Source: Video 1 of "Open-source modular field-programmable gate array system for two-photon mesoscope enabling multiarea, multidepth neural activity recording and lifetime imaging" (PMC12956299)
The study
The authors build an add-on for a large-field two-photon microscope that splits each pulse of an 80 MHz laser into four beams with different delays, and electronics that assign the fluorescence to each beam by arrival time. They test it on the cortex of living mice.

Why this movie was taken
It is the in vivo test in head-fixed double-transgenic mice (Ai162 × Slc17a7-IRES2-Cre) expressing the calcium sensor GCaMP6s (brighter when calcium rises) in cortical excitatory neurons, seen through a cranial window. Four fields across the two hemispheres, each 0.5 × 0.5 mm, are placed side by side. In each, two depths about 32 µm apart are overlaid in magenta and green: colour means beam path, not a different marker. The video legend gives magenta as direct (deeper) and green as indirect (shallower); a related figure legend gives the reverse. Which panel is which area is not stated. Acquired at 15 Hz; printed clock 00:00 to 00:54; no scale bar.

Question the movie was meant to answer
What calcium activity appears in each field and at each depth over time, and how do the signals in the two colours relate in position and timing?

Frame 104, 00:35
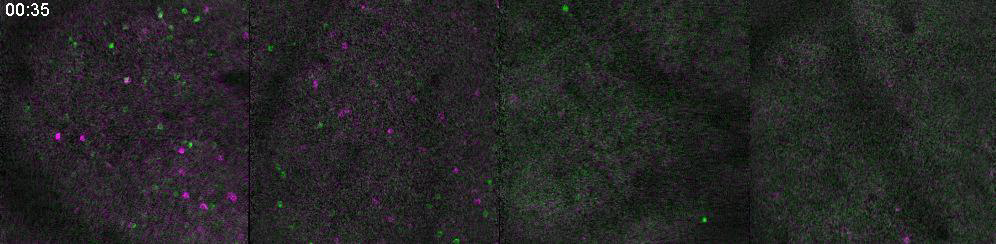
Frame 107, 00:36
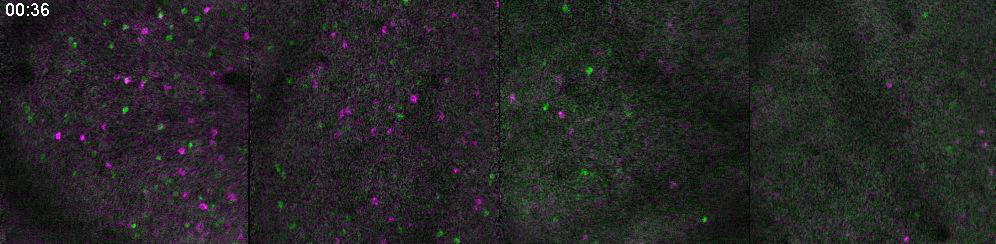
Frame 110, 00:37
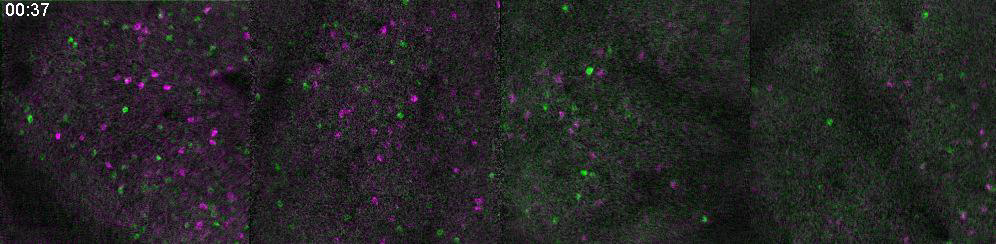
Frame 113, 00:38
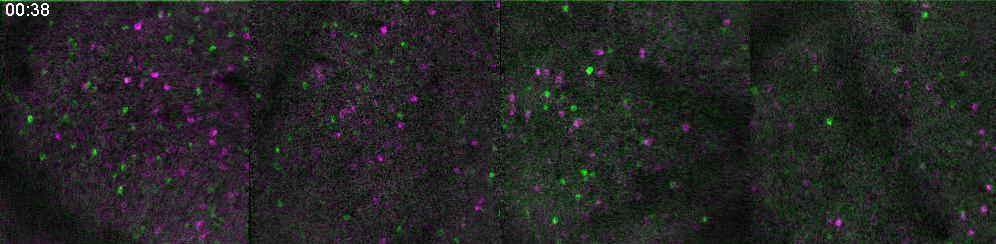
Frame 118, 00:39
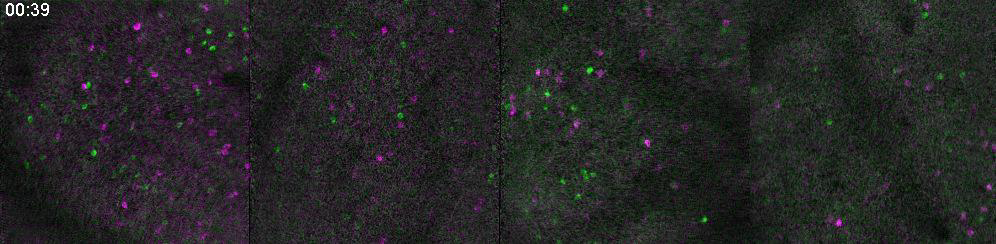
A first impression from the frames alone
A direct-path pair is bright in the quiet spells and dims during the third broad round. Seen: both somata light by 00:30, while most other cells are quiet, and stay bright to 00:36. As the third round builds, the inner one weakens by 00:37 and is lost by 00:38. The outer one is still bright at 00:37 but faint at 00:39–00:41, when that round peaks and ends. The outer one returns by 00:44 and stays bright to 00:54; the inner one returns by about 00:52. The outer cell is also dark or faint in the first two rounds, but the inner one was visible early in the first. The notes record the lighting at 00:30 but not the opposition to the rounds. Known: arousal and movement suppress some excitatory neurons while exciting others. Inference: the pair may belong to a set favoured by the quiet state or inhibited by the recruited population. Two cells and a few state changes could also match by chance.

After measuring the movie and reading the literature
Two neurons dim as a broad burst builds
Two neighbouring mouse cortical neurons light up in a quiet spell and fade as the third burst of widespread activity builds, but 20 of 36 matched cells measured over a slightly wider plane of the data behave comparably and quiet periods show similar losses, so a special opposition is not shown.

What cannot be tested comes first: the movie has no record of movement, pupil or stimulus, no calcium-insensitive reference for focus, and only about three rounds. Cause and mechanism are therefore open.

What is seen is solid. In the first field two somata about 50 µm apart brighten together after 27 s and fade as the third broad round builds. The outer averages 86 grey levels at 29.5-36 s, falls to 37 by 39.5-41 s and returns to 76. The inner averages 70, falls to 4 and returns partly (41) in the last seconds. Noise is about 3 levels, neither soma is saturated and lateral shift is at most 0.2 px. The inner cell also lit at 16-19 s and fell during the first round.

Opposition to the population is not shown. Against the mean of the other ROIs (746 in all) the outer correlates at -0.21 and the inner at +0.02, ordinary under circular shifts (p 0.31, 0.62) and phase randomisation. Both cells are dark through long quiet stretches, so quiet alone does not turn them on. One measure goes the other way: their rate of change is strongly negative during rounds (ranks 11 and 3 of 746; phase-randomised p below 0.01). It was chosen after seeing the traces, 30 of the 36 cells on in the same quiet spell share the sign, and a rough deconvolution removes it. A weak real tendency remains possible.

Other cells give the context. Of 36 ROIs on at 31-35 s, 22 fell to half or less in round 3. But with one fixed window design, 10 of 43 quiet windows lost as large a fraction as round 3, and 6 of 43 as large as round 1. So even a round-specific switch-off is not established; general turnover is the simplest account. Axial motion is unlikely but not excluded: non-cell texture changes in both planes in round 3, yet the decay is gradual and both cells return late.

The source paper already plots these two cells. In Fig 5d, two of the ten Path-1I ROIs coincide with them, and all ten match magenta cells in the movie within 3 px. That also places the pair in the indirect, shallower plane, against the video legend and the first reader's 'direct-path'. Their printed traces overlap too much to separate, and I found no comment on their dimming. The nearest paper opened reports 10% of V1 layer 2/3 excitatory neurons decreasing in locomotion in darkness. What is left as new is one undiscussed example. The original 5-min recording could settle whether it repeats.

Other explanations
1. Quiet-favoured cells, or cells suppressed by movement, arousal or the recruited population: about 0.2. For: the dF/dt result; the inner falls in rounds 1 and 3; the outer recovers in later quiet. Against: level correlations are chance; each cell is dark through long quiet stretches (0-15 s both; inner 40-51 s); outer slightly raised in round 2. Behaviour unmeasured. Six other ROIs follow quiet-round-quiet, so such a set, if real, is not this pair alone.
2. Axial displacement in the round: about 0.1, not excluded. For: non-cell texture correlation falls in round 3 in both colours (magenta 0.79 to 0.61, green 0.71 to 0.49), and both planes share it. Against: neuropil activity would do the same; half-times are 1.0 and 2.4 s; after the round ends near 40.5 s the outer stays at 36-42 until about 42 s and the inner stays off about 10 s; 7 of 36 cells hold their level.
3. Leakage, ring subtraction or display scaling: about 0.03. For: sign-reversed leakage exists in uncorrected data (Fig 5f). Against: ring changes a few levels while the somata lose 60-70; no partner event in green; the paper corrects leakage.
4. Bleaching or lateral drift: excluded for this; both cells return and shift is at most 0.2 px.

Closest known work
NEAREST OPENED: PMC5030095 (passages): mouse V1 layer 2/3 two-photon imaging, 1124 excitatory cells in 12 mice; 28% were locomotion responsive in darkness and 10 ± 1% decreased activity during locomotion. Same: a minority of superficial excitatory cells is less active in the active state. Differs: running measured, V1, many cells; here no behaviour, two cells, wide rounds.
PMC6450901 (passages): rat motor cortex, strongly and weakly population-coupled neurons coexist. Same: diversity of coupling. Differs: freely moving rats, no anti-coupled pair.
Opening of abstract only: PMC8967903, sign of running correlation varies across visual areas; PMC13171287, choristers, soloists and ON/OFF states; PMC10263341, barrel-cortex membrane potential in quiet wakefulness and whisking.
LEFT AS NEW: only this example, two plotted but undiscussed cells; no new principle.

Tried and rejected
Level correlation in 24 variants (populations, windows, detrending) against circular shifts: none below p 0.076; phase-randomised version agrees. A 'unique pair' reading: rejected (6.4% of similar pairs are as correlated). An excess of switching off at rounds: suggested by hand-picked control windows (2/43, 4/42) in my first pass, not upheld when all quiet windows were used. dF/dt opposition: strong against shifted and phase-randomised traces, but post hoc, shared in sign by 30 of 36 selected cells, and lost on deconvolution. Texture as a focus test: falls in round 3 but cannot separate neuropil from motion. Reading the pair's 5-min traces from Fig 5d: lines overlap. Limits: about three rounds gives little power, so a null is not proof of independence; the 746 ROIs may include duplicates across colours. The same method finds recruited cells with correlations up to about 0.9.

